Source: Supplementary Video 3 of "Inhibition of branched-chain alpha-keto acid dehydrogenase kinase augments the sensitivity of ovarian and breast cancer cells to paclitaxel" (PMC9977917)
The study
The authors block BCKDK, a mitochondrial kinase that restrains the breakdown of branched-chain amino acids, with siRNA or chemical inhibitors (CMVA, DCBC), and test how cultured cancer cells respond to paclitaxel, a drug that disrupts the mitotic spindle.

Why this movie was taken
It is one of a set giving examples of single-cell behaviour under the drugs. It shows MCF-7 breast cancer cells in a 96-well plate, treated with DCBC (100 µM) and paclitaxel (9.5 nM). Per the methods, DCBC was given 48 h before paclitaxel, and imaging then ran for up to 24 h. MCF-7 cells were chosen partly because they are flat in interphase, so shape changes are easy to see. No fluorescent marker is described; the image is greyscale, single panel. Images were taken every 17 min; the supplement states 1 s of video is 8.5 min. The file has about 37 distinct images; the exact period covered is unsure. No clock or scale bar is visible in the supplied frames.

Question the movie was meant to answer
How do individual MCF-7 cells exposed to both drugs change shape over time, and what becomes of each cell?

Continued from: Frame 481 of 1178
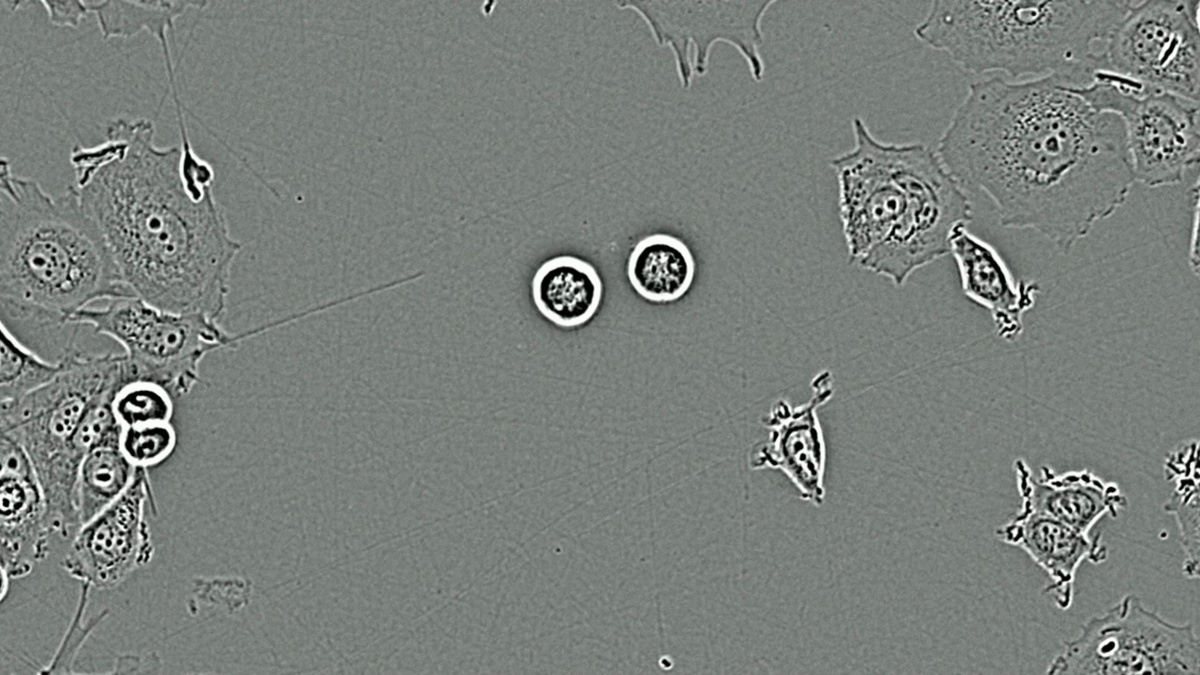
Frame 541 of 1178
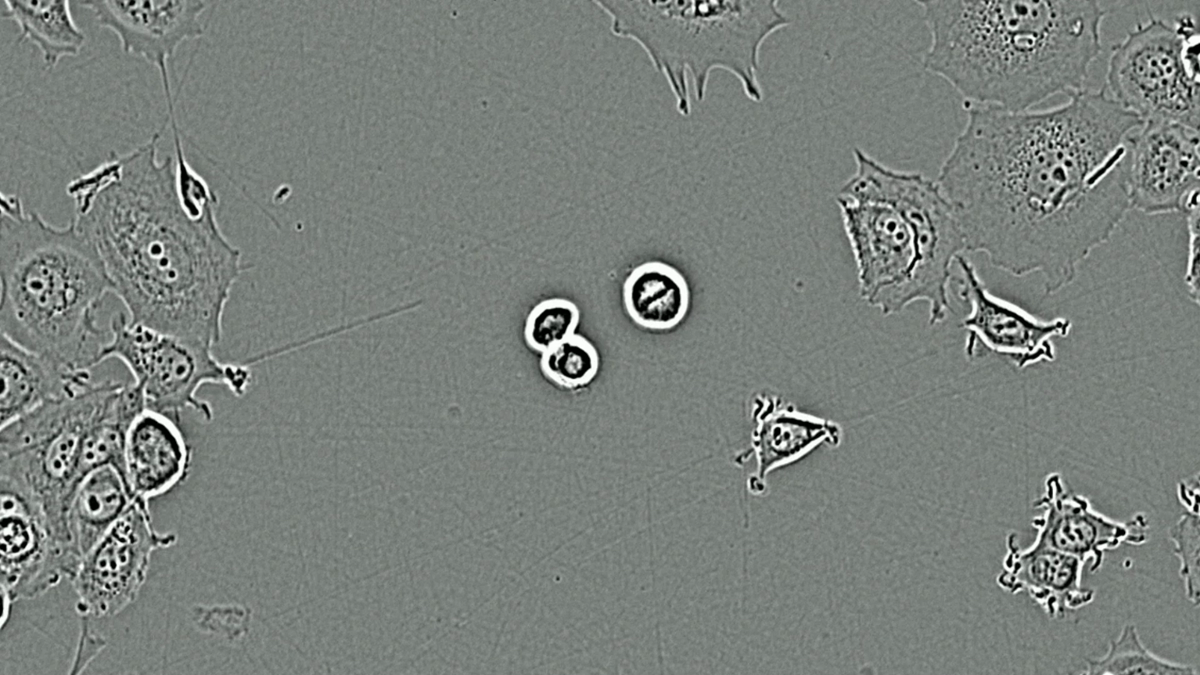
The left arrowed cell has divided, so it was not held in mitosis. Its two daughters, one slightly smaller, meet at a deep waist. Alignment, anaphase and furrowing must all have passed since the last image, 17 min ago, and equal chromosome sharing remains unproven. From rounding to division this cell took about 51 min (34 to 68 min), a little longer than the untreated average at most.

Its partner, which held only scattered clumps before, now has a narrow, straight bar across its middle. This is most likely an edge-on metaphase plate, meaning a largely bipolar spindle has gathered most chromosomes despite paclitaxel. A few misaligned ones could be missed, and anaphase has yet to follow.

In the left island, the two daughters I described have given way to one larger, oval, less rounded body with no visible waist. Their furrow may have regressed to leave one binucleate cell, or the daughters may have pressed together as they respread among crowded neighbours; I cannot yet choose.

The beaded cell now looks like a nucleated body bounded by a curved edge that lies over or partly inside its flat neighbour, whose nucleoli are pushed to one side. Overlap of two thin cells and cell-in-cell entry would look alike. The lone cell keeps reshaping its protrusions in interphase.

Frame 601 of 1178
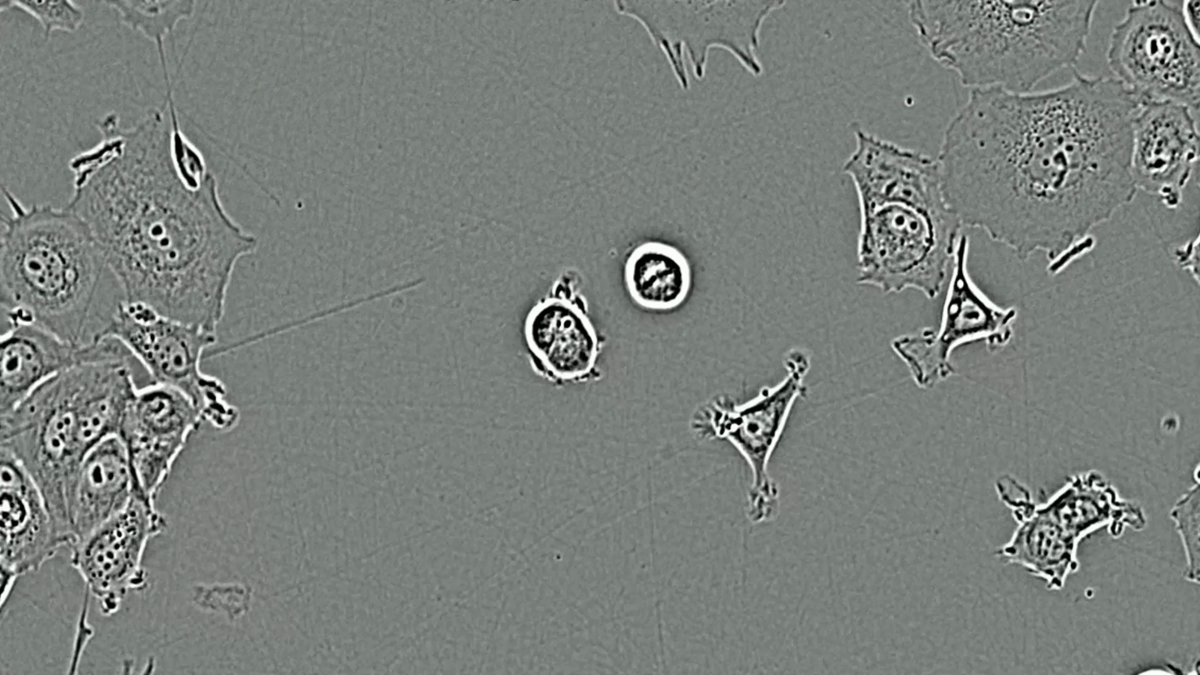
The left arrowed cell's daughters now lie within one common oval outline, their deep waist almost gone, so the division I reported may not be lasting. The furrow may have regressed, as can happen when chromatin is left in its path or the midzone is faulty, giving one binucleate cell. Alternatively, the daughters have pressed together as they begin to respread: a small notch and faint internal groove persist, and another pair lost and regained its boundary. Folds around the margin suggest renewed attachment more than death.

The partner still holds its plate across the middle at much the same angle, slightly rougher but without anaphase. Two images 17 min apart show this plate, and the cell was first seen round 51 min ago; a few poorly attached chromosomes could be keeping the checkpoint active, making a modest delay.

In the left island, the oval body has flattened into interphase, with one clear nucleus and a second mottled area below it; whether this is one daughter or a pair remains unclear. The beaded cell's rounded, nucleated outline now lies wholly within its flat neighbour's margin. At the bottom edge of the field, a flat cell has shrunk to a thick, bright arc, probably rounding for mitosis, but nearly all of it is out of view. The spindle-shaped cell has reached the cluster above, and the lone cell has spread a ruffled fan.

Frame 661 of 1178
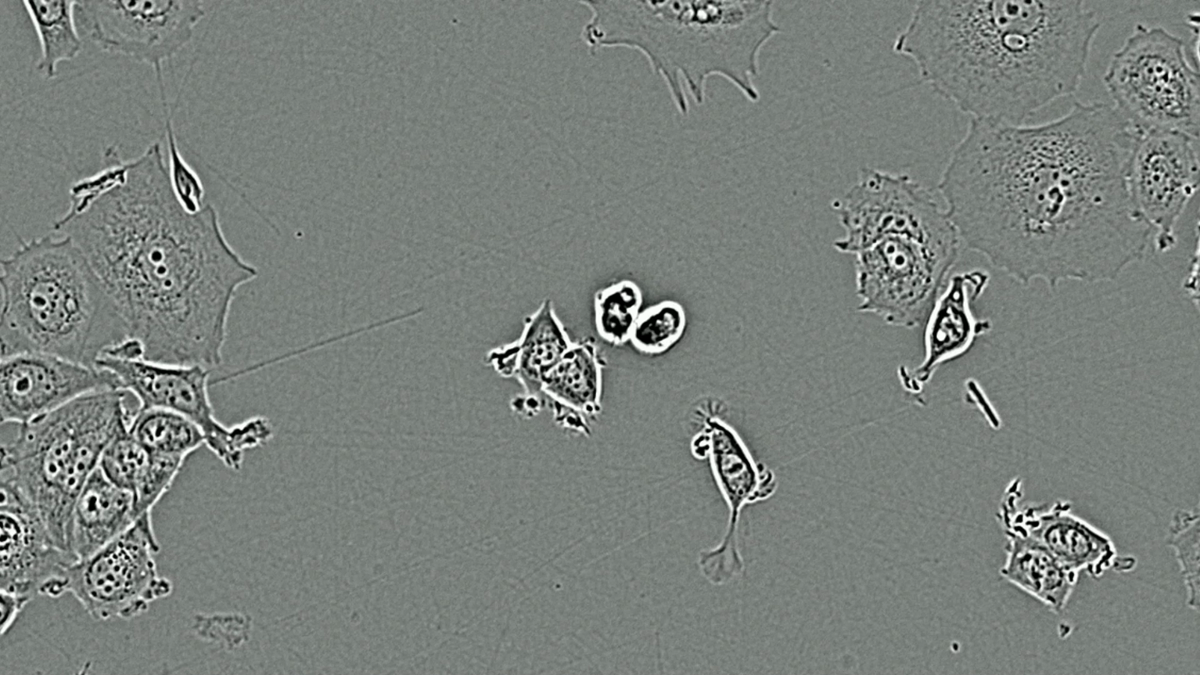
The right arrowed cell has left metaphase and divided, so its checkpoint was satisfied. It took about 68 min (51 to 85 min) from rounding, the slowest division so far and roughly twice the average of untreated MCF-7 cells (PMC6274318), so a modest delay is likely. Its two similar-sized daughters lie on either side of the former plate, as expected when a bipolar spindle separates chromosomes and the furrow cuts between them. They are still round and contain dark clumps, probably condensed chromatin, so equal sharing cannot be judged.

The left arrowed cell's daughters have flattened and pushed out pointed protrusions. A sharp boundary now separates them, correcting my suggestion of furrow regression: they had pressed together while respreading. Each holds several nucleolus-like spots, as their mother did before mitosis, so these favour a normal return to interphase over fragmented nuclei.

In the left island, two smaller bodies, each with its own nucleus, now occupy the place of the oval cell, making fusion less likely there too. The lone cell has become elongated, with a narrow tail ending in a small fan, while the spindle-shaped cell has shortened. All four divisions followed so far appear to have produced two living daughters.

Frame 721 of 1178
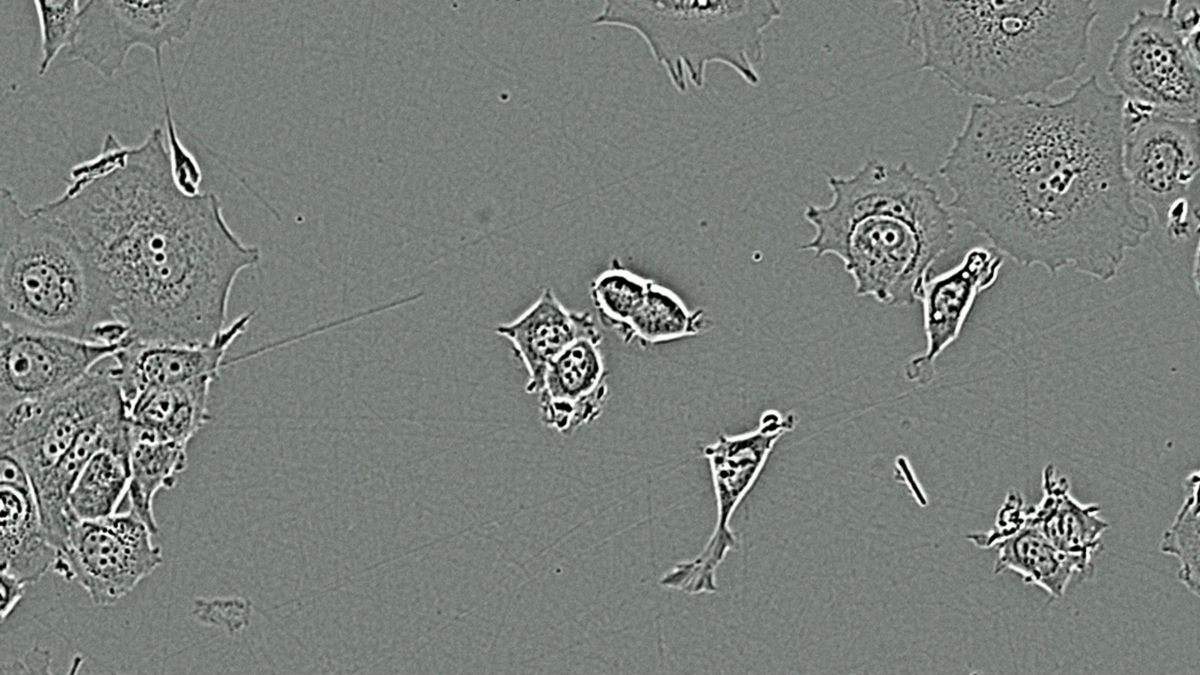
The right arrowed cell's daughters have begun leaving mitosis and reattaching. Their dark clumps have given way to finer, more even contents, as expected when chromosomes decondense, and each has put out short spiky protrusions at its free end, probably actin-driven and seeding new adhesions. They now lie pressed end to end with a notch and partial groove between them. Since the left cell's daughters passed through the same stage and then showed a clear boundary, I read this as respreading rather than furrow regression, but it is not settled.

The left cell's daughters remain two bodies: one is angular and spread, while the other has a compact nucleus holding several large dark spots, probably nucleoli re-forming.

In the left island, a neighbour of the first pair there is probably entering mitosis: its large nucleolus has vanished and speckled contents fill an angular, sharper-edged body, as when chromosomes condense. The upper daughter of that pair now shows a small outlined body beside its nucleus, which could be a micronucleus from a lagging chromosome or simply a vacuole.

The lone cell has turned and broadened into a triangle, keeping its fanned foot and a rounded knob at the opposite corner, so its motility machinery still works. No clear death is visible.

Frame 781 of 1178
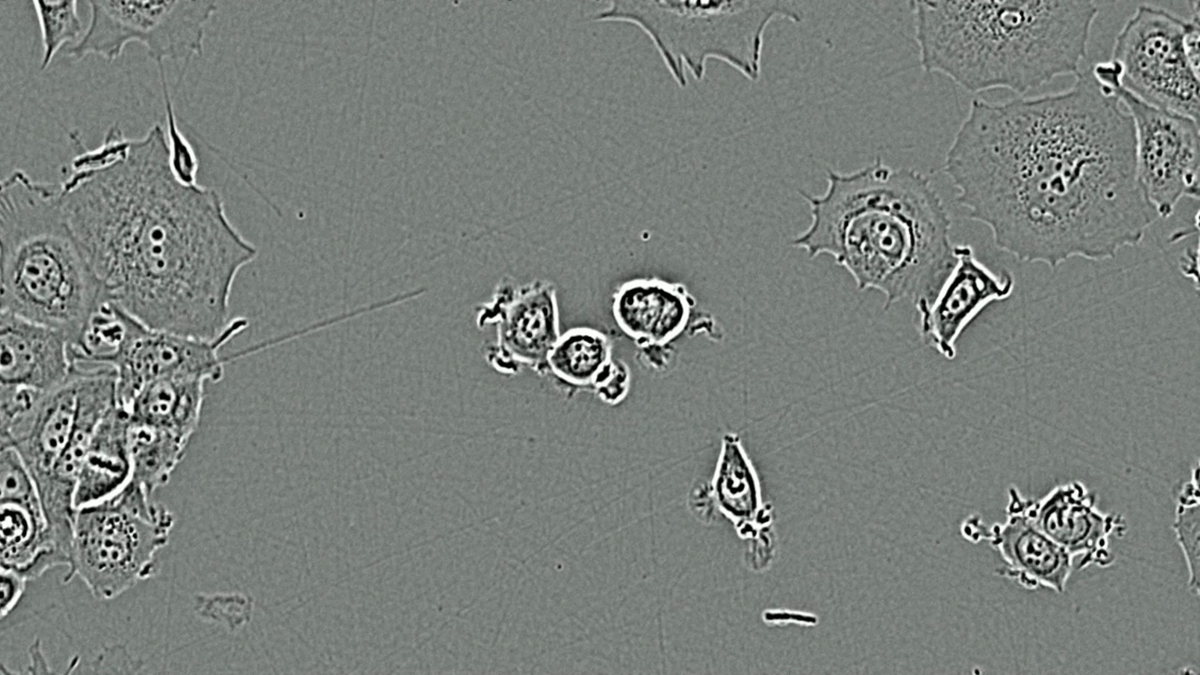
The right arrowed cell's daughters have lost their visible boundary. Where two bodies met at a notch, one bright-rimmed, rounded body now sits with mottled contents and thin remnants of its protrusions still attached. The furrow may have regressed to leave one binucleate cell, or one daughter may have slid over the other as both contracted. This weakens my respreading reading, but other pairs here have lost and regained their boundary.

The left cell's daughters remain separate, with nucleolus-like spots in both. One has rounded up again and carries a knobbly, bleb-like lobe, while the other has curled its margins into thick folds. Since both look interphase, this is probably contractility and unstable adhesion, although early stress is possible.

In the left island, a cell that had a speckled nucleus now shows a dark bar across it, possibly a metaphase plate in a new mitosis, though a membrane fold could look alike. The lone cell has withdrawn its long tail and ruffles at its base.

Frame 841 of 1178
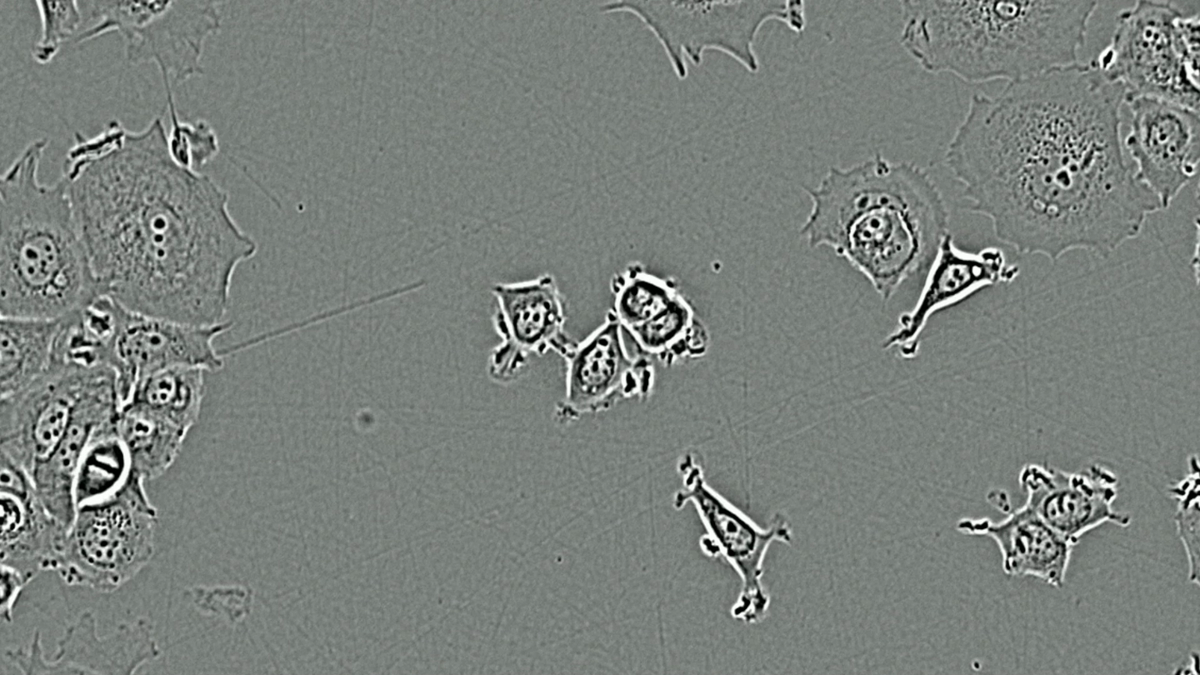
The right arrowed cell's daughters are two cells after all: a sharp boundary now runs between two bodies, each with its own nucleus-like outline and dark spots, within a shared margin. This corrects my furrow-regression reading. They had probably contracted tightly together, and new short protrusions suggest they are starting to reattach.

The left cell's daughter that had rounded and carried a bleb-like lobe has flattened into an angular, nucleolated cell, so that rounding was reversible contraction rather than early death. It keeps a narrow link to its sister and now touches the right pair. Several nucleolus-like spots in each nucleus still leave lobed or fragmented nuclei possible.

In the left island, the cell with the dark bar now has a bright, lens-shaped rim, which favours mitosis over a membrane fold. Its banded middle fits a metaphase plate or early anaphase, with no furrow yet. The lone cell has stretched out and rebuilt several protrusions, still in interphase.

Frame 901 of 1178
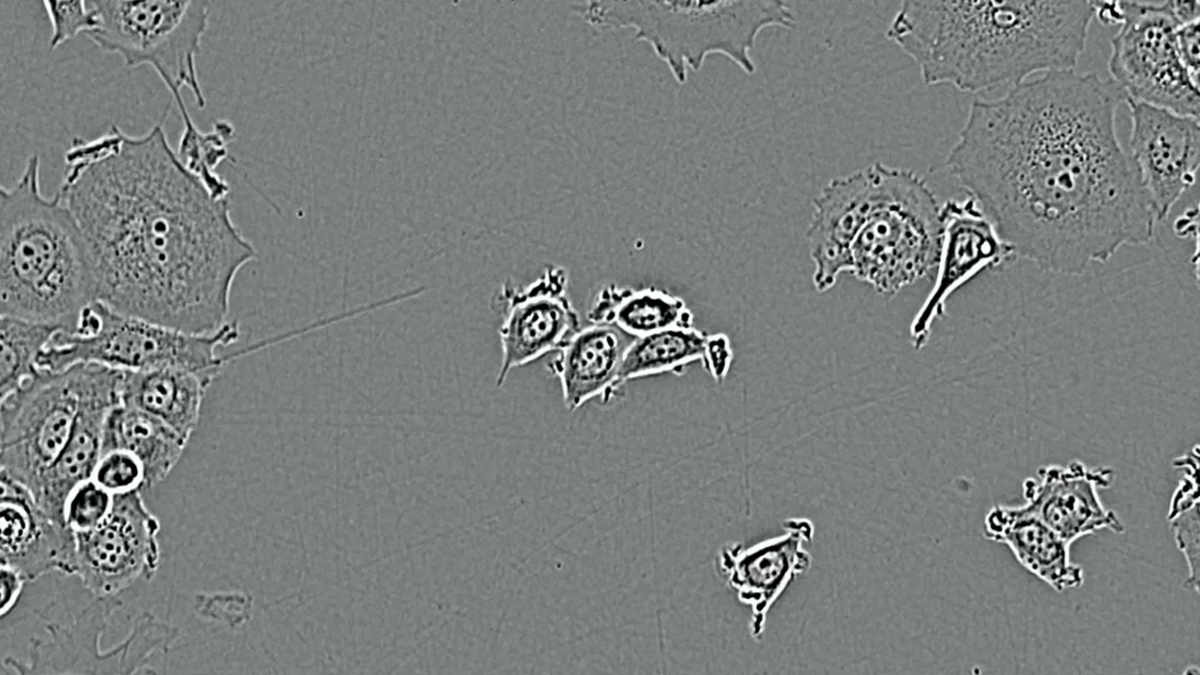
The banded cell in the left island has divided, confirming that it was in mitosis and that its checkpoint released anaphase despite both drugs. Two small, bright-rimmed bodies of similar size now touch where the single lens-shaped cell lay. Both are still rounded, with dark contents that are probably condensed chromatin, so equal sharing cannot be judged. This is the fifth division followed, and none has ended in lasting arrest or visible death.

The right arrowed cell's daughters have come fully apart as bodies and are back in interphase. One has stretched flat behind a broad foot and shows a nucleolated nucleus; the other is thicker, with folded margins, and lags in spreading. This settles them as two cells, against furrow regression. With the left cell's daughters they form a touching group of four, as MCF-7 cells rebuild island contacts. The several dark spots per nucleus leave subtle missegregation possible.

The lone cell has contracted into a compact triangle, its nucleus still interphase.

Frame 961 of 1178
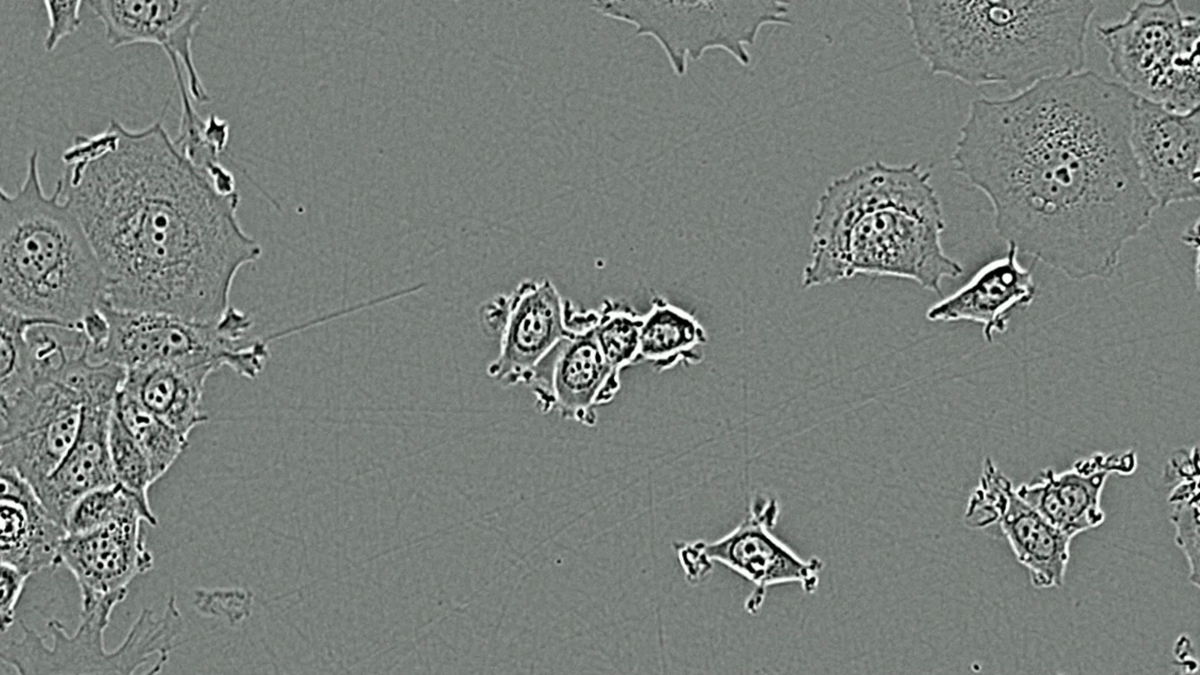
The fifth pair of daughters, in the left island, has left mitosis and reattached: both bright-rimmed spheres have gone. Two low, angular cells most likely replace them, one squeezed into a narrow strip beside the earlier daughters there and the other wedged against its granular neighbour. Loss of cortical tension and new adhesions would explain this flattening. Dark spots are beginning to show in the lower one, but crowding blurs both nuclei, so chromosome sharing remains unknown; neither blebs or shrinks as a dying cell would.

The four daughters of the arrowed cells have packed into a chain, all nucleolated and in interphase. In the right pair, the broad foot has been withdrawn and the thick, lagging cell is no longer distinct; both are now compact and similarly spread, though I cannot be sure which is which. Their contacts hold while protrusions turn over, as expected of epithelial cells regaining cohesion.

The lone cell has extended four processes. The beaded cell's nucleated outline still lies within its flat neighbour's margin, and the spindle-shaped cell has shortened and pulled away from them. No new rounding or clear death is visible.

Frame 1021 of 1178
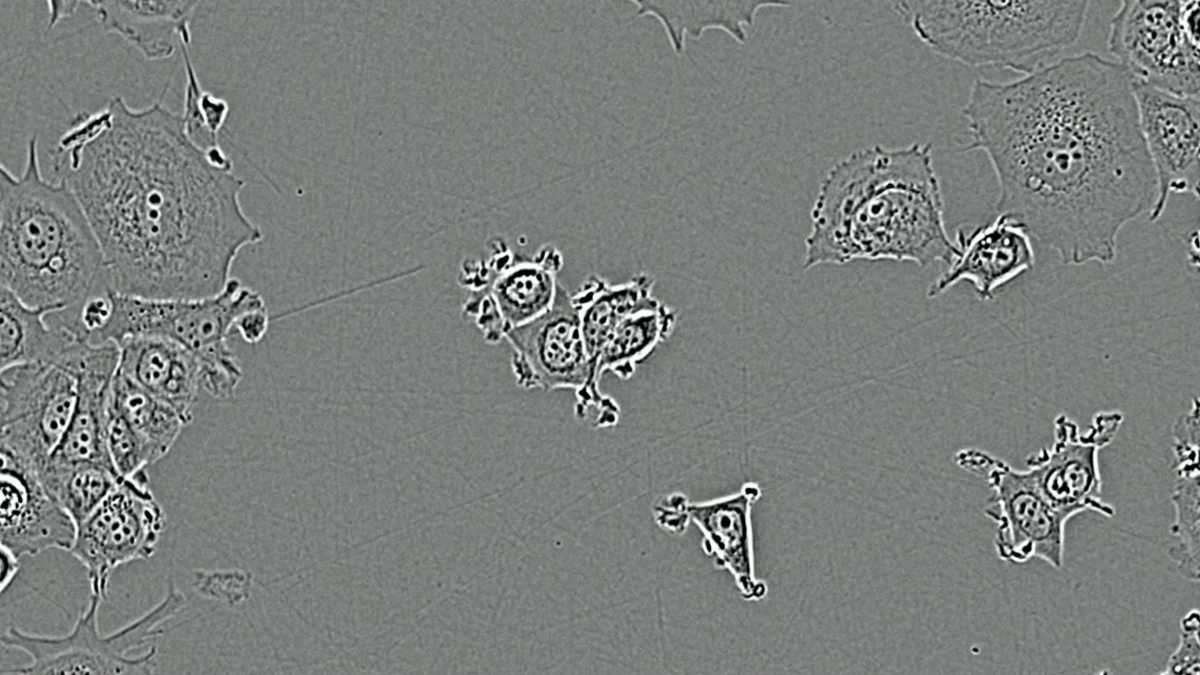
The arrowed cells' four daughters are tightening from a chain into a compact cluster, all in interphase with nucleoli visible. Growing cell-cell contact and contractile tension probably pull them together: the right pair has swung round to lie side by side, and a process from the group reaches past its neighbour to a ruffled foot. The outermost left daughter has drawn its body into a taut polygon with knobbly lobes at its corners, whereas its sister has spread thin. That sister's nucleus is one smooth oval holding many dark spots, which favours multiple nucleoli over a fragmented nucleus, though small chromosome errors remain possible.

In the left island, the fifth pair of daughters is back in interphase: each now shows one nucleus with several nucleolus-like spots, with no sign of gross unequal sharing. The upper daughter of the earlier pair there keeps the small outlined body beside its nucleus.

The first pair of daughters, most likely the two-cell group at lower right, has stayed joined while extending ruffled arms; each has its own nucleus, further against fusion. The lone cell has lost a process and pulled into a concave triangle anchored at its tips, showing tension between few adhesions. The spindle-shaped cell has touched its flat neighbour again. No new mitosis or clear death is visible.

